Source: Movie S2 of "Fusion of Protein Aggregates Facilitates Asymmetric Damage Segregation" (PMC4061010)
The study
The authors image protein aggregates, a form of cell damage, in living fission yeast (Schizosaccharomyces pombe), which divides symmetrically, and combine this with a mathematical model to study how aggregates behave during the cell cycle and are passed on at division.

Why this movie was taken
It is part of the basic description of aggregates; no stress or drug is stated for it. Strain MC19 expresses the disaggregase Hsp104 tagged with GFP, shown in inverted contrast (dark = more GFP). Puncta report aggregates; the paper says Hsp104-GFP is also diffuse in the nucleus and cytoplasm. Left: fast imaging on a TIRF microscope, single plane at 200 frames/s, each movie frame a maximum projection of five images (about 25 ms), clock 0.000 to 1.500 s. Right: conventional wide-field, maximum projection of a 10-image z-stack every minute, clock 0 to 3600 s. The two panels are therefore not synchronous; whether they show the same cell is not stated. Scale bar 2 µm.

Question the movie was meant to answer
How, if at all, do aggregates of different sizes move within the cell on short and long time scales?

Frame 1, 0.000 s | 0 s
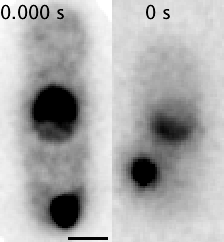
The system is the protein quality control of a fission yeast cell, a rod that grows at its tips and divides in the middle. Misfolded proteins clump into aggregates, and Hsp104, a hexameric ATPase, is known to pull polypeptides out of them together with Hsp70 and Hsp40. Hsp104-GFP therefore marks aggregates as puncta over a diffuse soluble pool. The experiment asks what moves these bodies: thermal diffusion, which crowded cytoplasm should restrict most for large ones, or directed transport or tethering. The answer bears on which daughter inherits the damage.

Each cell now carries one dominant aggregate. In the fast-imaged cell it lies close to one tip; in the slowly imaged cell it sits to one side, between mid-cell and an end. Both look more than 1 µm wide, though blur and saturation enlarge them. The large round body at mid-cell, about 2.5 µm across, is most likely the nucleus rich in soluble Hsp104 rather than a giant aggregate; its paler sector is probably the nucleolus, which would hold less Hsp104. The mottled cytoplasm of the fast-imaged cell includes faint specks that could be small aggregates or noise. Neither cell shows two separated nuclei, so both are probably in interphase. One frame cannot yet show motion.

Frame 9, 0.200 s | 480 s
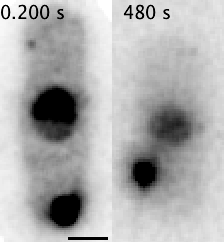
The cytoplasm is letting small aggregates jiggle while it holds the large ones nearly still. In the fast-imaged cell, a faint Hsp104 punctum becomes clear at 0.100 s beside the cell wall, in the half away from the large aggregate. It then shifts by only 0.1-0.2 µm between 25 ms frames without a steady heading, as expected for thermal diffusion; it probably came into the focal plane rather than just forming. The large aggregate near the tip stays put, but 0.2 s is too short to separate slow diffusion from tethering.

The slowly imaged cell's large aggregate also keeps its place beside the nucleus for 8 min, arguing against sustained transport. In the half away from it, a faint small aggregate appears at 240 s and stays in the same neighbourhood through 480 s, wandering about 0.25-0.4 µm per minute and turning back. Staying so local over minutes already suggests that something restrains it. Other faint specks beside the nucleus come and go and cannot be linked. The nuclear signal changes from a crescent to a fainter, rounder patch; nuclear rotation, with some bleaching, could explain this.

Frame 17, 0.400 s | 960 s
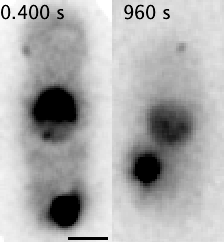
The large aggregates remain nearly immobile while small ones wander locally, so size seems to limit movement. In the fast-imaged cell, the small Hsp104 punctum zigzags along the cell edge, ending about 0.4 µm from where it was at 0.200 s. It nearly vanishes at 0.325 s, probably slipping out of focus. Another speck appears over the paler nuclear sector only at 0.400 s; whether it lies inside the nucleus is unclear.

In the slowly imaged cell, the faint small aggregate in the half away from the large one remains trackable every minute. It stays within about 1 µm, reversing direction. Free diffusion at the rate implied by the fast steps would carry it across much of the cell within a minute, so it is probably confined, transiently tethered or larger. The large aggregate creeps only 0.2-0.3 µm in 8 min, which slow diffusion, jostling or slight cell drift could explain. The nuclear pattern keeps reshuffling without clear further dimming, favouring reorientation over bleaching.

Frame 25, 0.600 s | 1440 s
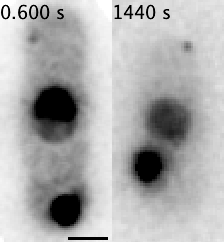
The small aggregates keep exploring their surroundings while the large ones hold their places. In the fast-imaged cell, the Hsp104 punctum fades around 0.475-0.500 s and returns about 0.7 µm nearer the closest tip, then steps back slightly by 0.600 s. If it is the same body, diffusion through depth explains this without transport. The speck over the paler nuclear sector is gone by 0.425 s, so it was a brief visitor or noise. The large aggregate does not move.

In the slowly imaged cell, the small aggregate steps about 0.5 µm toward the nucleus by 1020 s and returns, ending 0.3 µm from its start, which strengthens the case for confinement or tethering. Its Hsp104 signal rises by more than half between 1200 and 1260 s and stays higher; growth, an unseen fusion between frames, or a better-focused position could each explain that. Around 1260 s the large aggregate and nucleus shift along the cell and are back by 1440 s. The cell outline moves less than 0.2 µm, so drift explains only part of this and the contents also shift inside the cell. Another speck lies briefly beside the nucleus at 1140 s. No fusion is directly visible.

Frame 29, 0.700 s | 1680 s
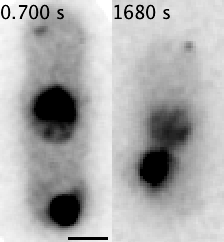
The small aggregate is still moving by what looks like thermal diffusion, while the large one barely creeps. In the fast-imaged cell, the Hsp104 punctum advances about 0.4 µm toward the nearest tip over 75 ms, then jumps about 0.35 µm inward from the cell edge and looks smeared, probably because it moved during the 25 ms projection. Such a turn argues against sustained transport; a few aligned steps occur by chance in a random walk. Dark specks flicker in the paler nuclear sector at 0.675 and 0.700 s, too briefly to link. The large aggregate stays put.

In the slowly imaged cell, the large aggregate shifts about 0.35 µm across the cell while the nucleus moves a similar distance toward it, narrowing their gap. The small aggregate wavers but ends almost where it began, and the opposite cell edge holds still, so whole-cell drift does not explain this approach. Slow diffusion, displacement by nearby organelles or slight cell rolling could. The small aggregate's return again suggests confinement. No aggregates merge.

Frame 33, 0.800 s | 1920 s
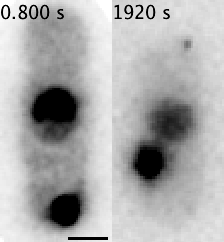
The cytoplasm keeps its small aggregates local over minutes, although over milliseconds one of them moves freely enough to leave view. In the fast-imaged cell, the Hsp104 punctum near the tip fades at 0.725 s and is gone from 0.750 s on. It most likely diffused out of the single focal plane, since disaggregation within 50 ms is implausible. The specks over the paler nuclear sector also do not persist, and the large aggregate stays fixed.

In the slowly imaged cell, the small aggregate moves only about 0.1 µm in 4 min. It wandered about 0.3 µm per minute before 1200 s, when its signal was about half as strong, so it has slowed after brightening. This would fit a larger aggregate diffusing less, but local holding, perhaps at the cortex near the tip, would look the same. Its size cannot be compared with that of the fast-imaged punctum, recorded on another microscope. The large aggregate moves further, about 0.4 µm net, but wavers sideways, as slow diffusion or jostling would produce. The nucleus shifts about 0.2-0.3 µm toward the small aggregate's end, partly alongside the large one. Their gap reopens slightly, so the earlier approach was not the start of a lasting association. Nuclear Hsp104 becomes more evenly spread, again consistent with reorientation.

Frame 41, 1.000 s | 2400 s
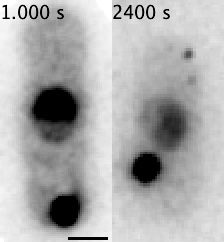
A second small aggregate has become trackable in the slowly imaged cell, and it shows the same slow, interrupted motion as the first. Its faint Hsp104 punctum appears beside the nucleus by 2100 s, lingers there until 2280 s, then lies about 0.8 µm nearer the first one by 2340 s. The first creeps about 0.5 µm toward the nucleus over several minutes, while the cell outline does not shift that way, so this is movement within the cell rather than drift. This weakens my suggestion of firm cortical anchoring and fits loose confinement or transient binding better. The two end about 1.3 µm apart, unfused, and one approach could be chance.

The large aggregate shifts only about 0.3 µm, mostly by 2100 s. Nuclear Hsp104 becomes lopsided again, consistent with continued reorientation.

In the fast-imaged cell, the large aggregate stays fixed and the lost punctum does not clearly return; flickers near and within the nucleus are too brief to follow.

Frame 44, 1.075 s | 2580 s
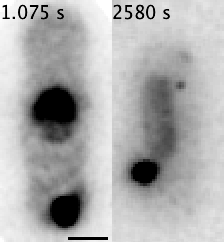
The slowly imaged cell is now dividing its nucleus. The Hsp104-rich nucleoplasm stretches along the cell from about 2.8 to 4.3 µm in 3 min and narrows, most likely because an anaphase B spindle is pushing the two poles apart. Fission yeast is known to keep its nuclear envelope closed in mitosis, which would explain why soluble Hsp104 stays enclosed while the nucleus deforms. By 2580 s the signal hints at two lobes, but they have not separated. The recent changes in nuclear pattern may therefore have included early mitosis, not only the rotation I proposed.

The large aggregate moves only about 0.25 µm toward its own end, perhaps nudged by the advancing nucleus, and remains in one half. The second small aggregate moves about 0.6 µm inward and now lies beside the nuclear end reaching into its half; the first fades but keeps its place. Neither is visibly carried along with nuclear elongation, and they have not fused.

The fast-imaged cell shows no clear change.

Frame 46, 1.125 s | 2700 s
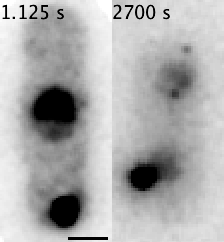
The slowly imaged cell completes most of its nuclear separation, while its aggregates stay largely where they were. By 2640 s the Hsp104-rich nucleoplasm forms two lobes joined by a thin bridge; by 2700 s their centres are about 4.3 µm apart and only a faint trace of bridge remains. Continued anaphase B spindle elongation probably drives this.

The large aggregate shifts only about 0.25 µm toward its own end, while one daughter nucleus arrives beside it. This suggests its inheritance is set by where it already sat, not by transport on the spindle. The second small aggregate probably moves about 0.5 µm toward mid-cell while the other daughter nucleus passes it outward, ending at that nucleus's inner edge; the projection cannot show whether it touches it. The first moves about 0.4 µm tipward. They are now 2.3 µm apart, so their earlier approach did not lead to fusion.

In the fast-imaged cell, the large aggregate is still fixed and specks in the paler nuclear sector remain fleeting.

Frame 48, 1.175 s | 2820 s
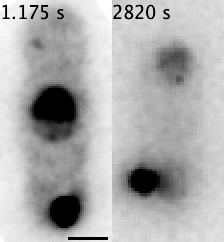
The slowly imaged cell keeps driving its daughter nuclei toward opposite ends, widening their separation from about 4.3 to roughly 6 µm in 2 min as the last trace of nuclear bridge disappears. Continued late anaphase B spindle elongation is the likely motor.

The large aggregate shifts about 0.25 µm tipward while its neighbouring nucleus advances about 0.8 µm and draws level beside it. The aggregate has moved about 0.65 µm tipward since 2400 s, always less than the nucleus, so the arriving nucleus may be nudging it rather than carrying it. The second small aggregate moves about 0.8 µm outward, keeping pace with its nucleus's trailing edge. This qualifies my earlier view that nuclear movement leaves aggregates behind: transient attachment to the nuclear envelope or local cytoplasmic flow could explain it. The first small aggregate holds its place while the nucleus reaches it, then becomes indistinguishable at 2820 s, probably masked by nuclear Hsp104 rather than dissolved.

In the fast-imaged cell, a punctum near the tip is clear again at 1.150 s and moves about 0.3 µm inward in 25 ms. It may be the lost aggregate returning to focus. The large aggregate stays fixed.

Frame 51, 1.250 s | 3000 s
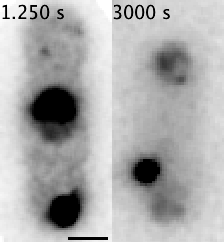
The late anaphase spindle is probably still separating the daughter nuclei until about 2940 s, but only one visibly advances. In the slowly imaged cell, the nucleus beside the large aggregate moves about 0.9 µm further tipward and passes it, while the other barely shifts, so they end nearly 7 µm apart. The large aggregate moves about 0.5 µm the opposite way over 3 min, back toward mid-cell. That argues against towing by this nucleus; cytoplasm displaced as the nucleus squeezes past could push it inward, though slow diffusion remains possible. The second small aggregate stays at its nucleus's trailing edge now that this nucleus has stopped, consistent with attachment or simple local confinement. Each daughter half therefore still holds at least one aggregate.

In the fast-imaged cell, the small punctum wanders about 0.5 µm inward in 75 ms. A speck in the paler nuclear sector stays put through 1.225 s before fading, longer than the earlier flickers. The immobile large aggregate keeps the small nub it has carried since the start, which could be part of its own shape or a second body against it; nothing shows fusion.

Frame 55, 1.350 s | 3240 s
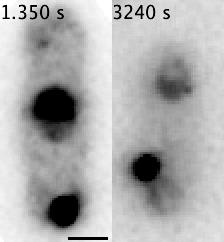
The slowly imaged cell has probably ended anaphase, because its daughter nuclei now move back inward. Their separation falls from about 6.7 to 5.2 µm, opposite to spindle pushing, with a brief re-widening at 3180 s. Most of the return is made by the nucleus in the small aggregate's half. In fission yeast, microtubules are known to keep the interphase nucleus centred and to return displaced nuclei (PMC8015250), so recentring in each future daughter is a likely cause, though no microtubules are seen here.

The second small aggregate ends about 0.55 µm inward, still at the edge of its nucleus. It shares that nucleus's reversal, moving inward by 3120 s, outward at 3180 s and inward again, while the large aggregate shows no such reversal. This disfavours cell drift and strengthens the case for loose association with the nucleus, although the aggregate shifts around its margin. The large aggregate creeps only about 0.2 µm toward mid-cell and remains in its half.

In the fast-imaged cell, the small punctum lingers for 50 ms, then hops about 0.4 µm back toward the tip, as diffusion would allow. The large aggregate and its nub stay where they were; their changing sharpness follows a brightness change of the whole field.

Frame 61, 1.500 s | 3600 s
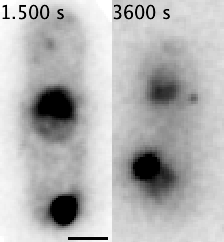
The daughter nuclei keep recentring after anaphase, while the aggregates do not follow them. In the slowly imaged cell, nuclear separation falls from about 5.2 to 4.5 µm. The nucleus in the large aggregate's half returns mostly after 3480 s, and its most Hsp104-rich part settles against that aggregate, which barely moves.

The second small aggregate comes away from its nucleus from about 3300 s: the gap is only 0.2-0.3 µm at 3360-3480 s and about 0.6 µm by 3600 s. At 3540 s it steps about 0.7 µm tipward as the nucleus moves inward, then steps back. This weakens my case for association with the nucleus; any attachment was brief, and local confinement fits better. A faint speck near that end's tip at 3540 and 3600 s could be the first small aggregate unmasked. Both halves keep aggregates, but Hsp104-GFP does not mark a septum, so whether inheritance is sealed cannot be judged.

In the fast-imaged cell, the small punctum disappears by 1.425 s and probably refocuses at 1.500 s, about 0.35 µm away; the whole field also dims by about a quarter, which alone would not hide it. The large aggregate has stayed fixed throughout, and its nub fades only with that general dimming.

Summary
Fission yeast collects misfolded protein into aggregates, which Hsp104, a known disaggregase, binds. In both panels one large aggregate persists and moves little, while small ones wander. In the fast-imaged cell, the large aggregate stays fixed near a tip for 1.5 s. A small punctum near the other tip makes irregular 0.1-0.4 µm steps per 25 ms, disappearing and returning, probably through the focal plane. In the slowly imaged cell, the large aggregate wavers by a few tenths of a micrometre in interphase. It shifts about 0.65 µm tipward as a daughter nucleus arrives (2400-2820 s), returns as that nucleus passes, and ends about 0.3 µm from its start after 3600 s. A first small aggregate is trackable from 240 s, brightens at 1260 s and then moves less; a second appears by 2100 s and moves up to about 0.8 µm per minute, with pauses and reversals. The nucleus elongates by 2580 s and has nearly separated by 2700 s. The daughter nuclei reach nearly 7 µm apart near 2940 s, then move back to about 4.5 µm. The large aggregate stays in its original half throughout, and the other half keeps at least one small aggregate. No fusion is established, and this label does not report a septum.

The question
The movie answers this partly. The large aggregate is immobile over 1.5 s and only locally mobile over an hour (compare 0.000, 0.600 and 1.500 s; 0, 1440, 2820 and 3600 s). Small ones move visibly, with changing direction and no sustained transport. In the fast-imaged cell the punctum's mean-square displacement grows from about 0.04 µm² at 25 ms to 0.13 at 100 ms, roughly as diffusion would produce (0.100-0.700 s). In the slowly imaged cell the first small aggregate's displacement levels off near 0.2 µm² over 8-16 min, far below free diffusion at the fast rate, so confinement or transient binding is likely (240-2700 s). Its mean step falls from about 0.3 to 0.15 µm per minute after its signal rises, which would fit slower motion with size but could also be local holding or focus. The evidence is one or two aggregates per size class, in panels not known to show the same cell. Single-plane imaging loses puncta, projection hides depth, and intensity is only a rough guide to size. Proving diffusion needs mean-square displacements from many tracks.

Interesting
1. The second small aggregate follows its daughter nucleus (2700-3240 s), then comes away from it from about 3300 s. This could mean brief binding to the nuclear envelope, or flow and coincidence. Confidence is low. Test: track aggregates in 3D with an envelope marker, and measure co-movement when nuclei are displaced without mitosis.

2. A daughter nucleus passes the large aggregate, which moves tipward ahead of it and then back, and the nucleus returns to settle against it by 3540 s. The nucleus might push the aggregate, and the aggregate might obstruct recentring, or the contact could be an overlap in projection. The movements are clear; pushing and obstruction are guesses. Test: compare nuclear position in daughters with and without large aggregates, using envelope and microtubule markers.

3. Nuclear Hsp104 is uneven, with a persistent pale sector in the fast-imaged cell and a shifting pattern in the other. The pale sector is probably nucleolus that excludes Hsp104, and rotation could move it. I am moderately sure of the nucleolus, less of rotation. Test: co-image a nucleolar protein and a spindle pole body marker.

